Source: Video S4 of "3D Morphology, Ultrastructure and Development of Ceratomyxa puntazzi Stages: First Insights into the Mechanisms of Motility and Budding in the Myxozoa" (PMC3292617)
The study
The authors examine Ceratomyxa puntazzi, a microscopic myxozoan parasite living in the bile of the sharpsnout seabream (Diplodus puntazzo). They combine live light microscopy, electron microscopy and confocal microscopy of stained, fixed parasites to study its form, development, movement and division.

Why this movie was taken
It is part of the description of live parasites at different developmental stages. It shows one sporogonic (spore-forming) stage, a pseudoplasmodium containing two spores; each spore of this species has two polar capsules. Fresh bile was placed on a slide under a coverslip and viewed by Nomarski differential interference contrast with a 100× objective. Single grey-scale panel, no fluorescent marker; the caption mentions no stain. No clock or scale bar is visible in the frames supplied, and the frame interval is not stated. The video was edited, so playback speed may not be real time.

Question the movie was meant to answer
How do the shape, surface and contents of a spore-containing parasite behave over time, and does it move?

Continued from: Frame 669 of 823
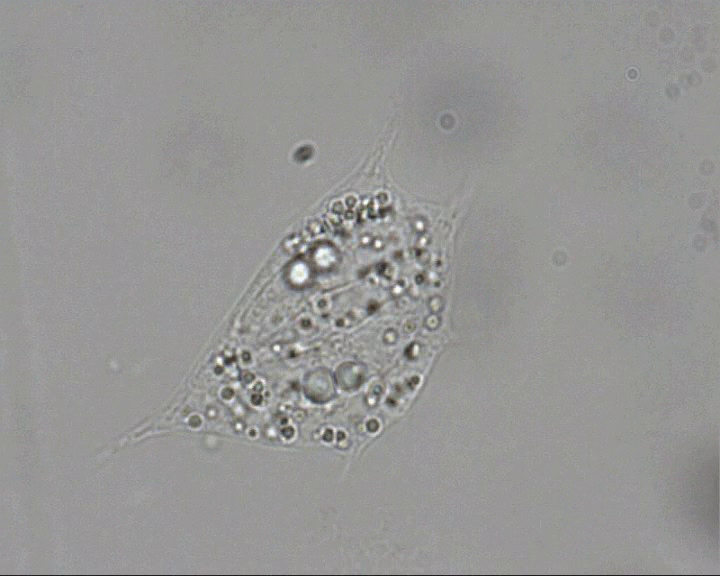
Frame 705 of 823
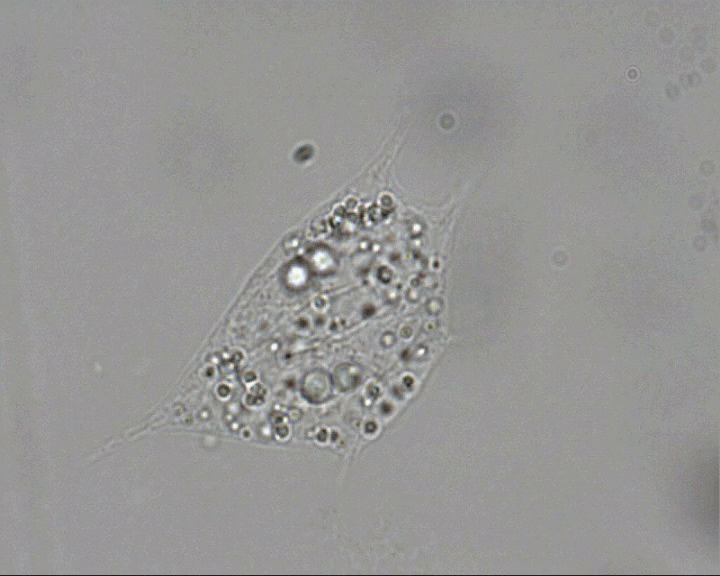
The pseudoplasmodium is stretching along its long axis, extending projections at both ends as its lower cytoplasm keeps flowing left. The lower-left projection reaches about a quarter of a capsule's width farther and narrows into one taper. Granules along the bottom edge and at that corner shift left by about a fifth of a capsule's width, while the corner's leading granule becomes fainter as it moves toward the projection's base. Cytoplasmic flow and local actin reorganisation probably act together here.

At the opposite end, the apical strands now lengthen clearly, by about half a capsule's width or more, as they lean farther right, and the upper-right tip lengthens slightly. Apical granules also edge right, so the body is being pulled or pushed out both ways rather than advancing.

Both capsule pairs, and granules between them, now creep left by about a tenth of a capsule's width. The usually still upper spore therefore joins this shift, although the outer cytoplasm still moves more. The small free particle outside the left side also drifts left, at about the pace it has kept for most of the movie, so a weak bile drift could contribute but cannot explain why the upper spore moves now. Material on the slide is fixed. Clear locomotion is still absent.

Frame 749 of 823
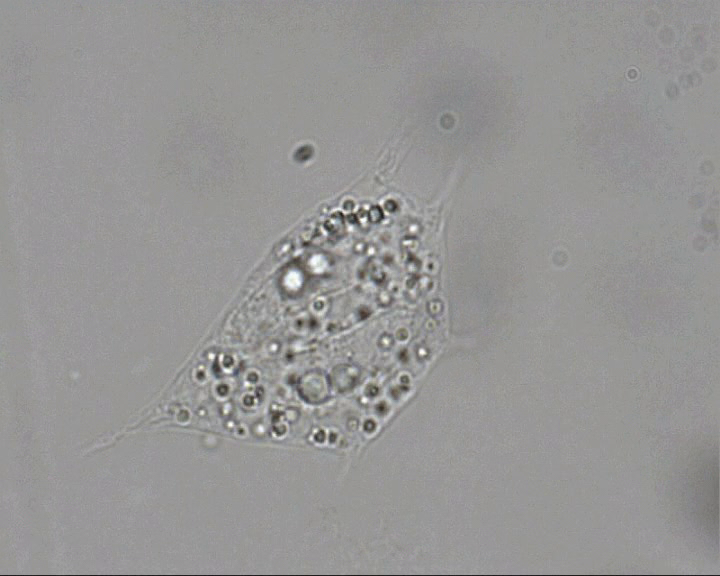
The pseudoplasmodium is now settling inward from its apex, and for once the upper spore moves more than the lower. The upper capsules creep steadily down and left by up to a fifth of a capsule's width, while the lower pair shifts left by about half as much, so the two spores draw slightly closer. This supports their semi-independent carriage and shows that neither is fixed in place.

Apical granules sink similarly and line up in an arc, leaving clearer cytoplasm beneath the apical strands, which look shorter and fainter. Local cortical contraction would explain this, although several granules also change focus.

The upper-right projection swings toward the apex and narrows, and a faint new projection emerges midway through the interval from the angle on the right flank. The lower-left projection stays long but its tip swings upward, while clustered granules behind it spread apart and its leading ones creep outward. The small particle outside keeps drifting left, so weak bile flow could add to the leftward creep. The parasite still does not travel.

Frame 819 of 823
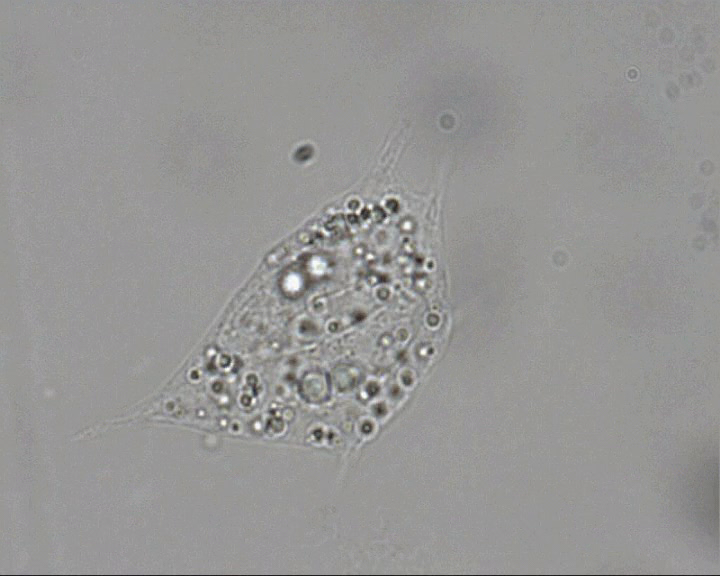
The pseudoplasmodium ends the movie still sending cytoplasm into its lower-left projection while its spores stay put. The leading granule there moves outward by nearly half a capsule's width and the tip reaches slightly farther as it swings upward, but granules along the middle of the bottom edge hardly move. The flow is now concentrated at that corner, probably with local actin remodelling.

The upper-right projection swings toward the apex, whose strands stand out more clearly. The faint projection on the right flank disappears as that margin rounds out, so it was brief, or left focus.

Between the spores, two small dark granules give way to one larger, blurred body. They may have fused, but overlap in depth is equally possible.

The lower capsules stay still and the upper pair sinks by less than a tenth of a capsule's width. Over the movie, a restless surface and fluid cytoplasm reshape the parasite around its spores without clear locomotion.

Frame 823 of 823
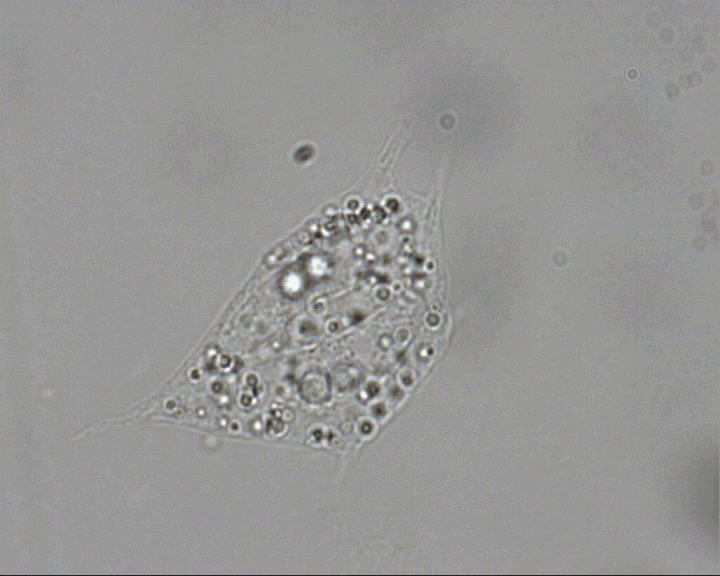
The pseudoplasmodium does not change visibly over these last four frames: both capsule pairs, the granules around them and the main projections hold their places, with only flicker-sized differences. Its surface remodelling and cytoplasmic flow are therefore too slow to show over so few frames, unlike a beating or rapidly contracting system. The enlarged, blurred body between the spores also persists, but that still does not separate granule fusion from overlap in depth.

Across the movie, the parasite keeps reshaping its edge and shifting fluid cytoplasm around two stiffer spores, probably through local actin-based protrusion and cortical contraction. Its projections lengthen, shorten and swing in different directions without coordinating into travel. This shows that a spore-bearing stage can still be active, but not whether it could move in undisturbed bile, because coverslip flattening or attachment may have held it in place. Spore maturation cannot be judged from this sequence either.

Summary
The pseudoplasmodium is one outer cell carrying two developing spores, each marked by a polar capsule pair. Granule-filled cytoplasm flows around these stiffer bodies while the edge extends, swings and withdraws tapered projections. In blood stages of another myxozoan, surface movement depends on actin and myosin [PMC5159882]; similar protrusion and cortical contraction probably drive the changes here, but no molecule was imaged.

Times are frame numbers, because the interval is unknown. Up to about frame 131, the contents creep mostly toward the right-hand margin; they pause or relax by 187–225. A single refocus falls at about 217–250; before and after it, material on the slide keeps a constant sharpness. During 265–317, the lower cytoplasm starts to flow toward the lower-left corner, and the lower capsules follow by about one capsule width between 187 and 823. The upper-right tip retracts around 573–623, then reaches out again by 669–705. By 823, the lower-left projection is long and thin, reaching about three capsule widths farther than in frame 1. The apical projections have swung more than two capsule widths toward the upper-right corner, which has itself drawn in and swung toward the apex, and the spores lie slightly closer together. Corners that first looked like anchors had therefore all remodelled.

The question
The movie answers this partly. Shape and surface are clearly active: the angular body of frame 1 becomes elongated and asymmetric by 823 (length-to-width ratio about 1.35 to 1.5), with projections splitting, swinging and withdrawing (187, 413, 623). The contents are fluid but unevenly coupled: granules move past the spores, and each capsule pair roughly keeps its spacing while the two pairs shift by different amounts (317–413, 749).

Parts of the parasite move, but clear locomotion is absent. Both spores end about half a capsule width from where they began, measured against material fixed to the slide. A free particle meanwhile drifts steadily leftward past the parasite, even while the contents creep right, so the early creep is not passive drift; the late leftward shift could be slow polarised movement or could include some drift. The spore-free pyriform stages of the same study (Video S1) make a useful contrast, since one turns by roughly 40 degrees while it stays in view. Speed, behaviour in undisturbed bile and spore maturation remain unanswered.

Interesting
First, the bottom thread's base moves left along the margin by nearly two capsule widths between about 251 and 823, about twice as far as the nearby spore; it had earlier slid right by about one (85–131). This could mean that cortical flow carries projections. I am moderately sure, since threads fade and may be replaced, and the refocus breaks the record before 251. Surface beads or a live actin dye, with and without myosin inhibition, would test it.

Second, the spores move semi-independently and lag behind the outer cytoplasm. A soft parent cell may spare its spores from surface forces. I am fairly sure of the lag but not of its benefit. Three-dimensional tracking of granules and capsules would measure the coupling.

Third, after the refocus the upper capsules develop dark surrounds and bright centres, one by about 317–359 and its partner by 413, and keep brightening almost to 823, while the lower pair softens later, one capsule before the other. Slide material stays equally sharp throughout, so this is not microscope drift. The spores are probably tilting and shifting in depth inside a body whose thickness is changing, although changing capsule contents could also alter their optics. I am fairly sure of the change but not of its direction or cause. Focal stacks over time, or quantitative phase imaging, would separate these.

